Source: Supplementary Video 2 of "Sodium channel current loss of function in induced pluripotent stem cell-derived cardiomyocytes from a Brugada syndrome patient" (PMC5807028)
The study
The authors reprogrammed skin fibroblasts from a man with Brugada syndrome (an inherited heart rhythm disorder) and from a healthy volunteer into induced pluripotent stem (iPS) cells, directed them towards heart muscle cells, and compared the structure and sodium current of the two. The patient carries one mutated copy of SCN5A (c.1100G>A, Nav1.5 p.R367H), which encodes the cardiac sodium channel.

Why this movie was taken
It is part of the basic description of the cells after cardiac differentiation. It shows a single three-dimensional cell aggregate from Brugada syndrome iPS cell line 1; a companion movie shows one from a control line. Aggregates were made from embryoid bodies, kept 4 days in suspension and then cultured on gelatin. The view is one panel of transmitted light, apparently with no fluorescent marker. No drug or stimulus is mentioned. A text overlay naming the sample appears in some frames. The aggregate's age, frame interval, playback speed and scale are not given.

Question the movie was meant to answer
Does the patient-derived aggregate show any movement of its own, and if so, where, how strongly and with what timing?

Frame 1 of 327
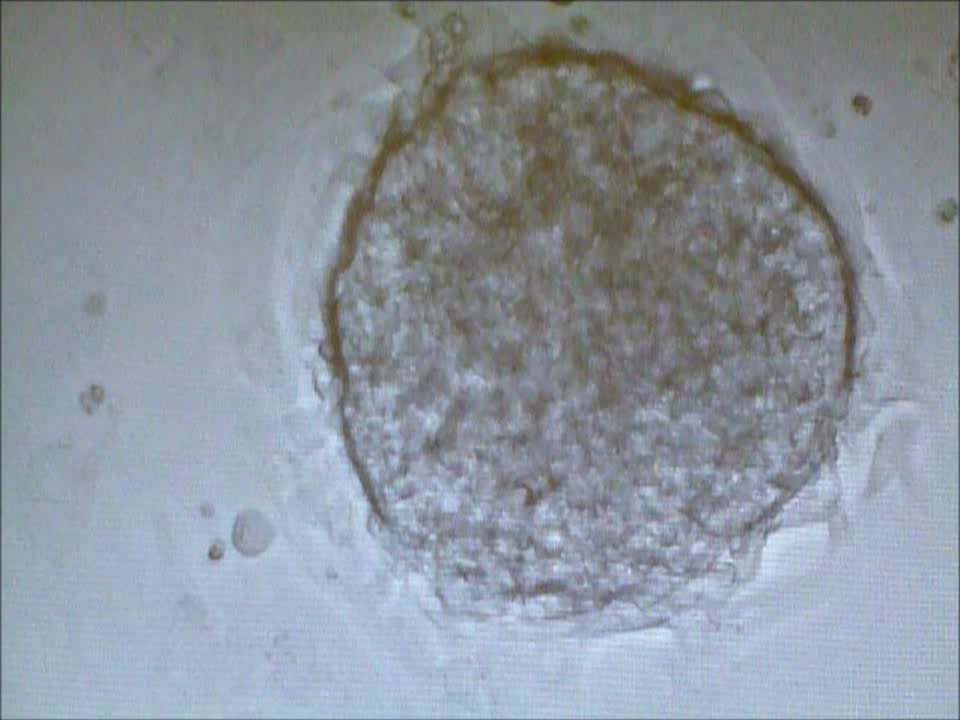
This is a ball of tissue grown from the patient's iPS cells, probably a mix of heart muscle cells, fibroblast-like cells and other descendants, since embryoid bodies rarely yield one cell type. Its cells are packed so deeply that transmitted light, with contrast coming from thickness and refraction, barely resolves individuals. A sharp dark border bounds most of the aggregate, as expected of a steep, rounded edge. At the lower margin that border fades into a paler, looser fringe, where cells are probably flattening onto the gelatin. The few round bodies lying free nearby are probably shed or dying cells.

In cardiac tissue generally, a spontaneously depolarising cell fires, gap junctions pass the current on, Nav1.5 drives the rapid upstroke, and calcium entry triggers further release that makes sarcomeres shorten. The R367H change lies in the channel's pore region, and other work found the mutant passes little or no current, leaving the normal allele to supply it. Immature iPS-derived heart cells can also fire largely on calcium current, so beating would show working excitation and contraction without measuring the sodium defect.

At this moment the aggregate is intact and attached-looking. One still cannot tell whether it is relaxed, shortening or quiescent; the internal texture and lower fringe provide landmarks for judging that.

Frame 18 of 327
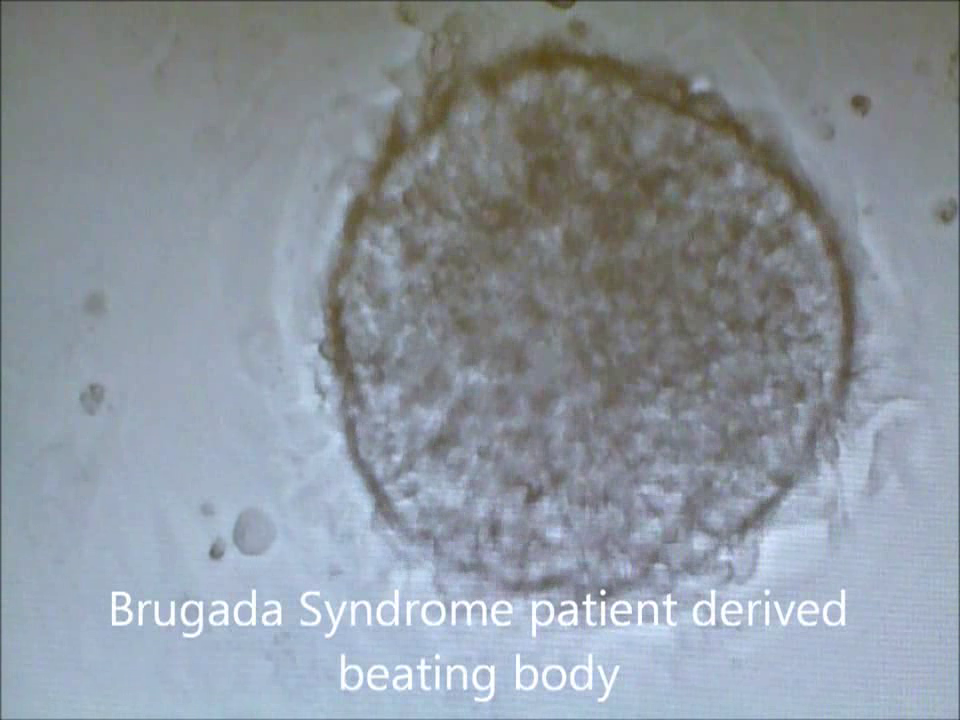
The aggregate stays at rest through most of this interval, then shortens abruptly near its end, between frames 15 and 18. The lower margin draws in toward the centre, and the formerly pale fringe gains a darker, rounder edge, as expected if the tissue bunches up and thickens there. The upper border moves inward by a similar amount, about 1% of the aggregate's diameter, and the sides by about half that, so the whole ball is closing in on itself. A free body well away from the aggregate does not share the step, which argues against stage motion; those beside the aggregate are tugged slightly toward it.

So quick a step from rest suggests active contraction: heart muscle cells probably depolarised, calcium rose and sarcomeres pulled on their passive neighbours. The frames cannot show where excitation began or which cells are muscle. The fringe I thought was flattening onto gelatin must be compliant or only weakly anchored. Frame 1 now looks like the relaxed state, but relaxation and repetition are still needed to call this beating.

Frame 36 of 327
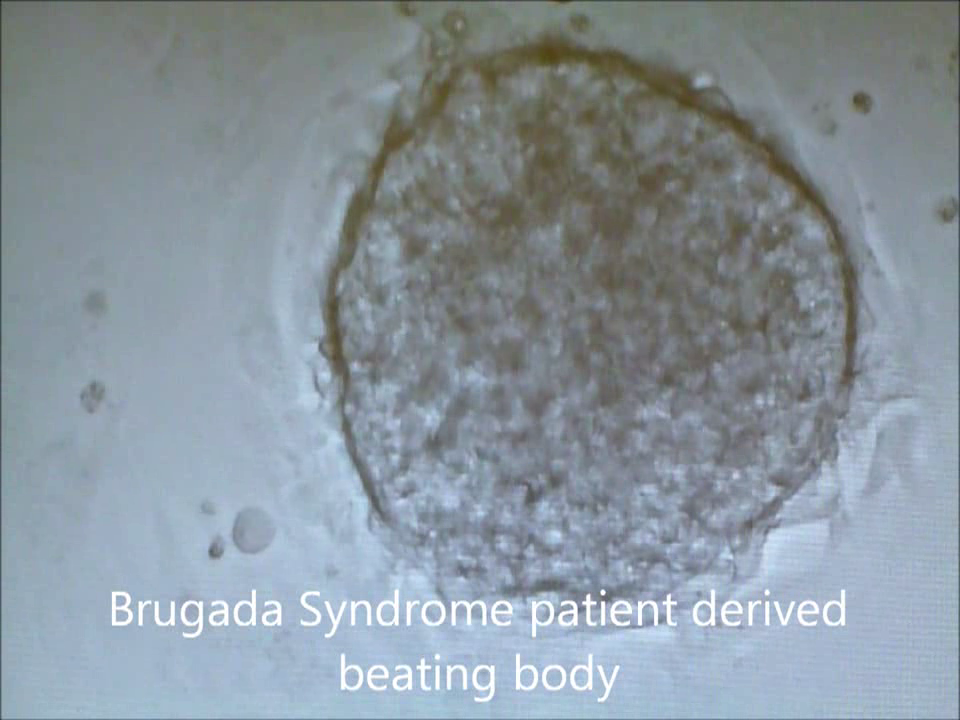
The aggregate completes the twitch and relaxes, which supports active, reversible contraction over a one-way collapse or detachment. Shortening is greatest around frame 21, when the lower margin is drawn in and forms a continuous dark arc. That arc breaks up by frame 24, and by frame 27 the lower tissue has spread outward again into its pale, loose fringe. The outline also turns from rounder to more angular, so the pull reaches beyond the lower region, although displacement remains largest there.

In heart muscle generally, relaxation follows when calcium is pumped back into the sarcoplasmic reticulum or exported by sodium–calcium exchange, releasing cross-bridges. Stretched matrix and passive neighbouring cells probably supply the recoil here.

From frame 27 to 36 the tissue stays essentially still. The shortened state thus lasted only about 6–12 frames, followed by a pause at least as long as most of that range. One full cycle shows no rhythm yet, and motion alone cannot measure sodium current.

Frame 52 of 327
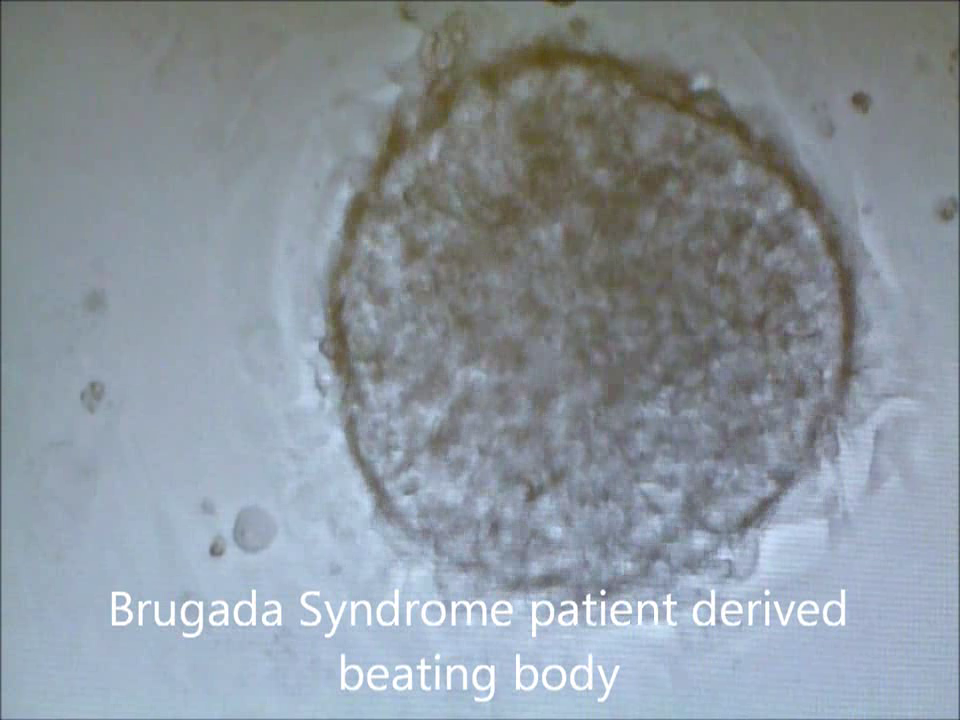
The aggregate stays relaxed until about frame 49, then starts a second contraction by frame 52, so the first twitch was not an isolated event. The lower margin again draws in and gains a darker edge, while the internal texture shifts and smears. The upper border moves inward almost as far by this frame, the sides somewhat less, and the outline rounds up, so the pull again comes from all round the aggregate. A distant free body stays in place, while those close to the tissue are drawn slightly toward it, probably because matrix or the surface layer passes on some of the pull.

The two onsets lie roughly 31–37 frames apart, with at least 22 frames of visible rest between them. With no stimulus mentioned, some cells are probably pacing themselves. In other iPS-derived heart cells, funny current and spontaneous calcium release slowly depolarise the membrane between beats, and gap junctions can recruit neighbours. Such coupling would fit the near-simultaneous movement here, although passive tugging could also spread it. A single interval cannot show whether the rhythm is regular.

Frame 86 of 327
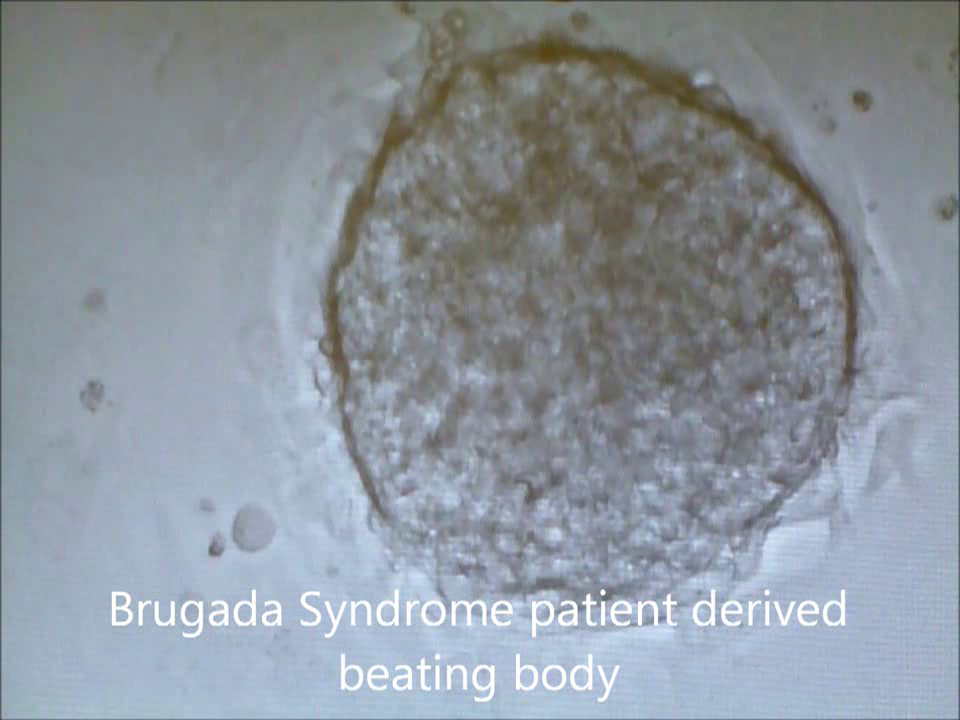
The aggregate completes its second contraction and relaxes into another pause. The lower margin is still drawn in at frame 58, then spreads outward into its pale fringe by about frame 63, and the outline becomes angular again. The shortened state lasted roughly 6–14 frames, much like the first, so the same contractile tissue probably produced both beats. The tissue regains nearly the same resting shape, which fits elastic recoil with little lasting deformation. A dark hook-shaped feature inside the lower half travels about half as far as the margin, and tissue nearer the middle less still, so displacement grows toward the free edge, as expected when a ball shortens throughout; that alone does not place the muscle there.

From about frame 69 to 86 I see no third contraction. At least 34 frames have passed since the second onset, so this cycle is already about as long as the first (31–37), or longer. The pacing cells are probably still drifting slowly toward threshold. Slow, regular beating remains possible, but the next onset is needed to judge it.

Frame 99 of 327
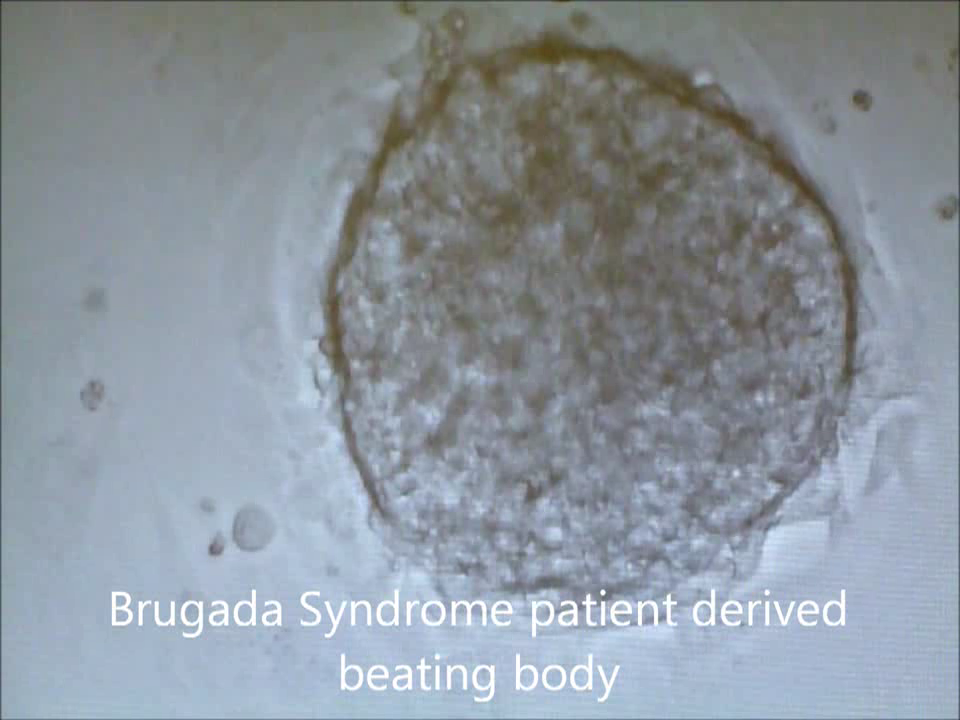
The aggregate beats a third time, and three similar cycles now make spontaneous, repeated contraction the best reading. The tissue is relaxed at frame 86 and clearly shortened by frame 88: the lower margin and the lower flank beside the loose, sheet-like material draw inward together, the edge there sharpens into a near-continuous dark arc, and the outline rounds. Recoil is under way by frame 93 and largely complete by 95–97, after which the tissue rests.

Shortening within about two frames, then a slower return, fits a muscle twitch: in heart cells generally, calcium release is abrupt and its removal takes longer. Adherent matrix and passive cells probably also shape the recoil.

The second and third onsets lie 34–39 frames apart, overlapping the earlier 31–37, so the rhythm is compatible with regular pacing, probably from one dominant group of cells. That is still only two intervals, and neither the pacing site nor the sodium current can be read from this motion.

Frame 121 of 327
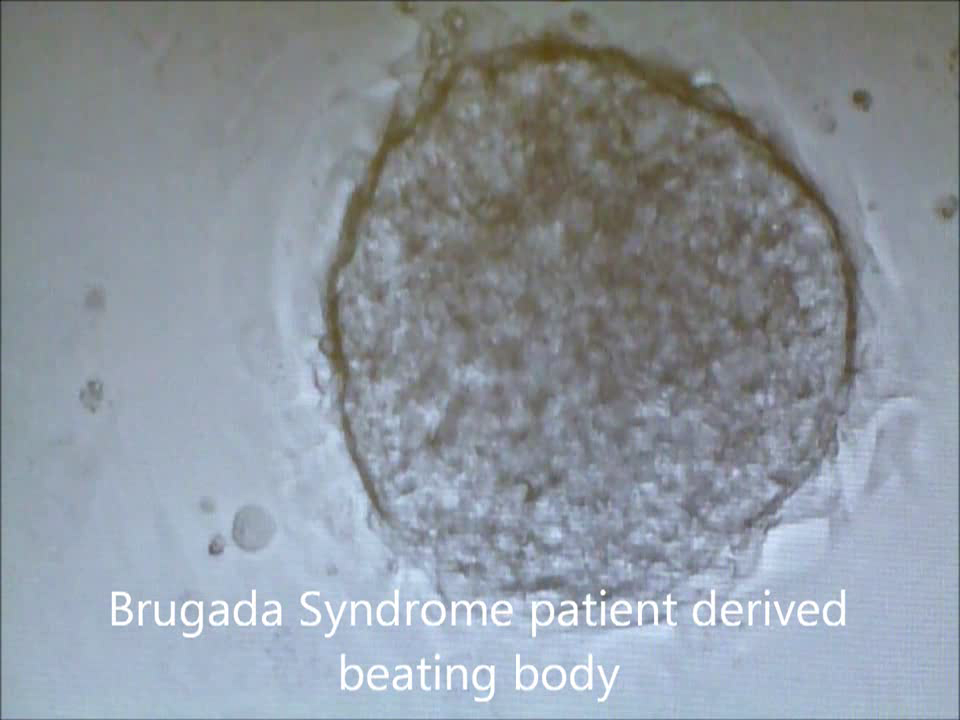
The aggregate stays relaxed throughout this interval, with the lower margin spread into its pale fringe, the outline angular and the hook-shaped feature in place. The slight change in fine texture at frame 121 comes without any margin movement, so I do not count it as the start of a beat.

Rest has now lasted at least 24 frames since the third recoil, and no smaller or separate twitch shows in any region. That fits one dominant pacing group driving the visible motion better than several independent ones, although weak contractions deep in the tissue could go unseen. Electrical activity too weak to cause shortening would also be invisible.

At least 33 frames have passed since the third onset, so this cycle is already close to the earlier 31–39. If pacing is regular, the next contraction should begin by about frame 127; a clear delay would point to a variable rhythm.

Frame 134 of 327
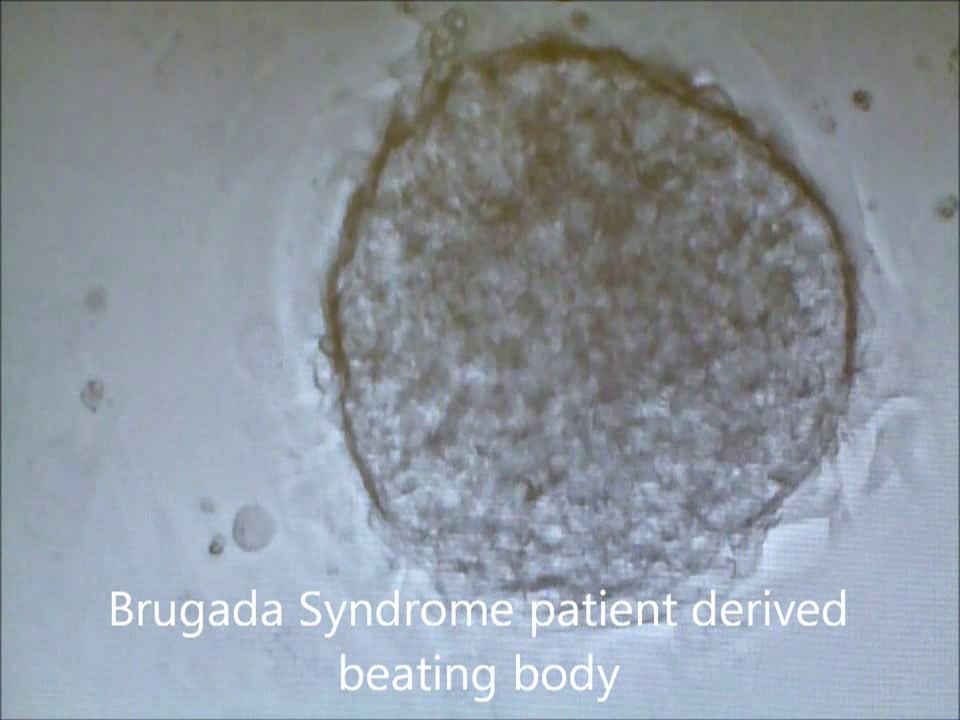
The aggregate beats a fourth time, on schedule, which makes regular pacing much more convincing. It is still relaxed at frame 121. By 123 the lower margin has pulled in and a continuous dark arc joins the lower flanks; the arc persists through 127, and by 130 the tissue has recoiled into its loose fringe, where it rests through 134.

This onset follows the third by 33–37 frames. All three intervals are compatible with one period of about 35 frames, although sampling could hide small irregularities. Such steadiness fits a dominant pacing group that resets with each beat, probably recruiting the rest through gap junctions. The similar shortening and near-complete recoil suggest that calcium is released and cleared comparably each time.

Regular beating here neither measures Nav1.5 current nor excludes a sodium defect: calcium current may carry much of the excitation, and the normal SCN5A allele remains.

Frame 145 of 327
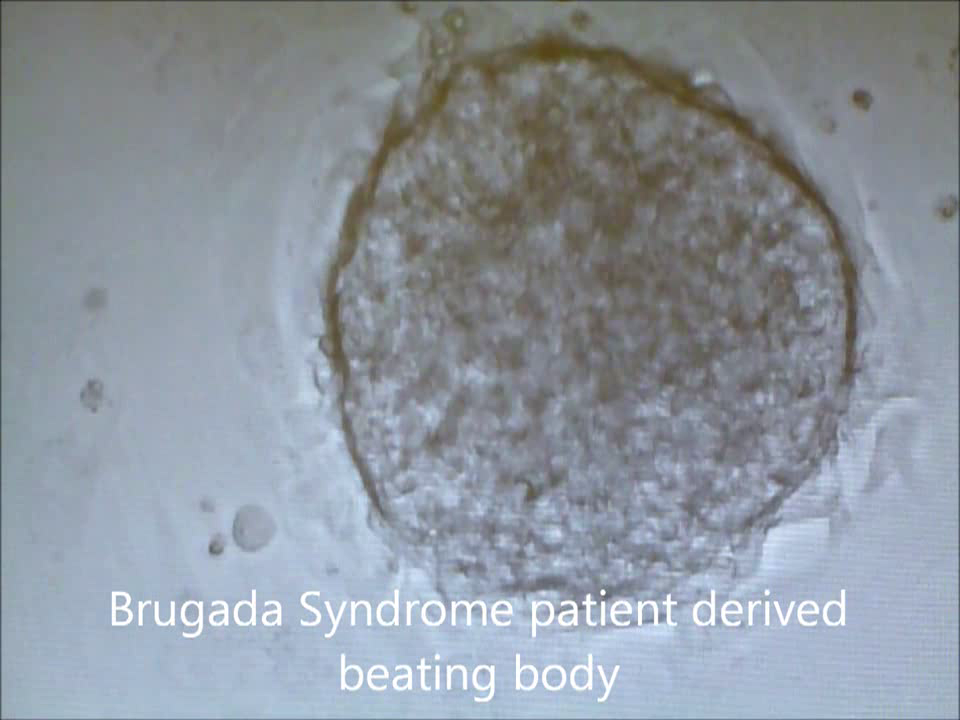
The aggregate rests between beats, with almost no movement from frame 134 to 145. The lower margin lies spread in its pale fringe and settles outward only by about a tenth of its beat excursion, the hook-shaped feature keeps close to its place, and the flank beside the loose, sheet-like material keeps its angular outline. The faint softening of fine texture at frame 145 comes without any displacement, so it is probably video compression rather than contraction.

Most relaxation was therefore over by about frame 130, with a small, slow remainder at the lower margin after the upper border had fully returned. Calcium has probably fallen low enough to release nearly all cross-bridges; the remainder could be the last of that, or soft fringe and matrix creeping back. No early extra twitch appears either, though deep or very weak ones could be missed.

The pacing cells are probably depolarising slowly toward threshold, which this view cannot show. The four onsets so far average 34–36 frames apart, so steady pacing predicts a fifth beat at about frames 155–159.

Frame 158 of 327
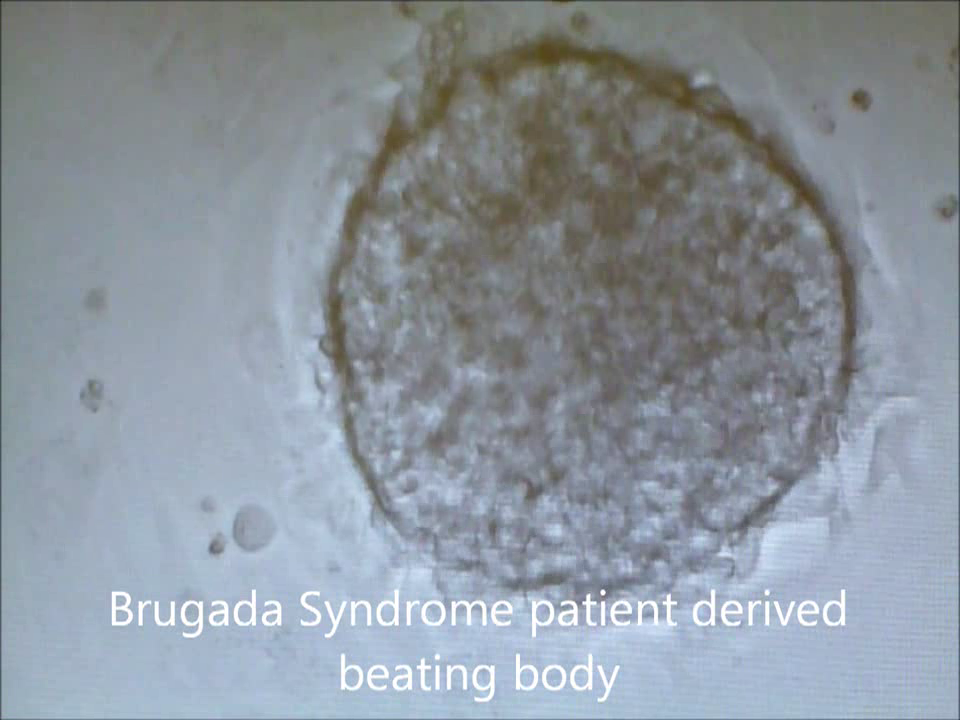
The aggregate starts its fifth contraction within the predicted window. It stays in its resting shape through frame 156. By 158 the lower margin has drawn in and darkened, the flank beside the sheet-like material has sharpened, and the outline has rounded, while the hook-shaped feature begins to move the same way by a smaller amount. The upper and side borders move inward in the same step, so the shape change again involves most of the aggregate. The lower arc is not yet continuous, so the tissue is probably still shortening.

No creep precedes the onset. That fits a threshold event: pacing cells probably depolarise without producing force, then fire and recruit their neighbours faster than these frames can resolve.

This interval is 33–37 frames, and the mean over all four is about 34.5–36. A gradual slowing or speeding of the rhythm is therefore not apparent, although a beat rate cannot be given without the playback speed.

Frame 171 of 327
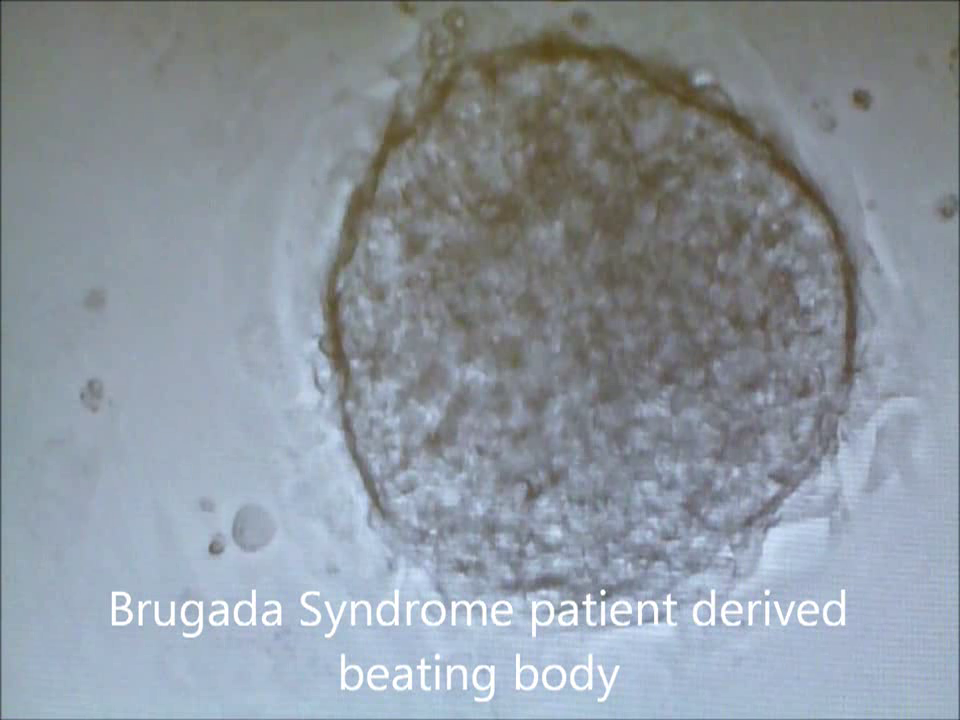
The aggregate completes its fifth contraction and recoils. Shortening was indeed still in progress at frame 158: by 160 the darkened lower margin has closed into a continuous arc and the outline is nearly circular. The lower margin holds this shape through 162, while the sides and upper border already begin to ease outward. By 165 the lower margin has spread most of the way back into its loose fringe and the outline is angular again. Its last quarter of recoil fades over roughly the next six frames, and no afterbeat follows.

The brief hold probably reflects calcium staying high enough to keep cross-bridges cycling, before its removal lets stretched matrix and passive cells pull the tissue back. The main part of the return is about as quick as the shortening, two to three frames; the slow tail is what makes relaxation longer overall, in keeping with my frame 99 contrast.

The shortened state lasts about 4–9 frames, overlapping the earlier beats, so nothing suggests prolonged contraction or fatigue. Steady pacing predicts a sixth onset near frames 191–194.

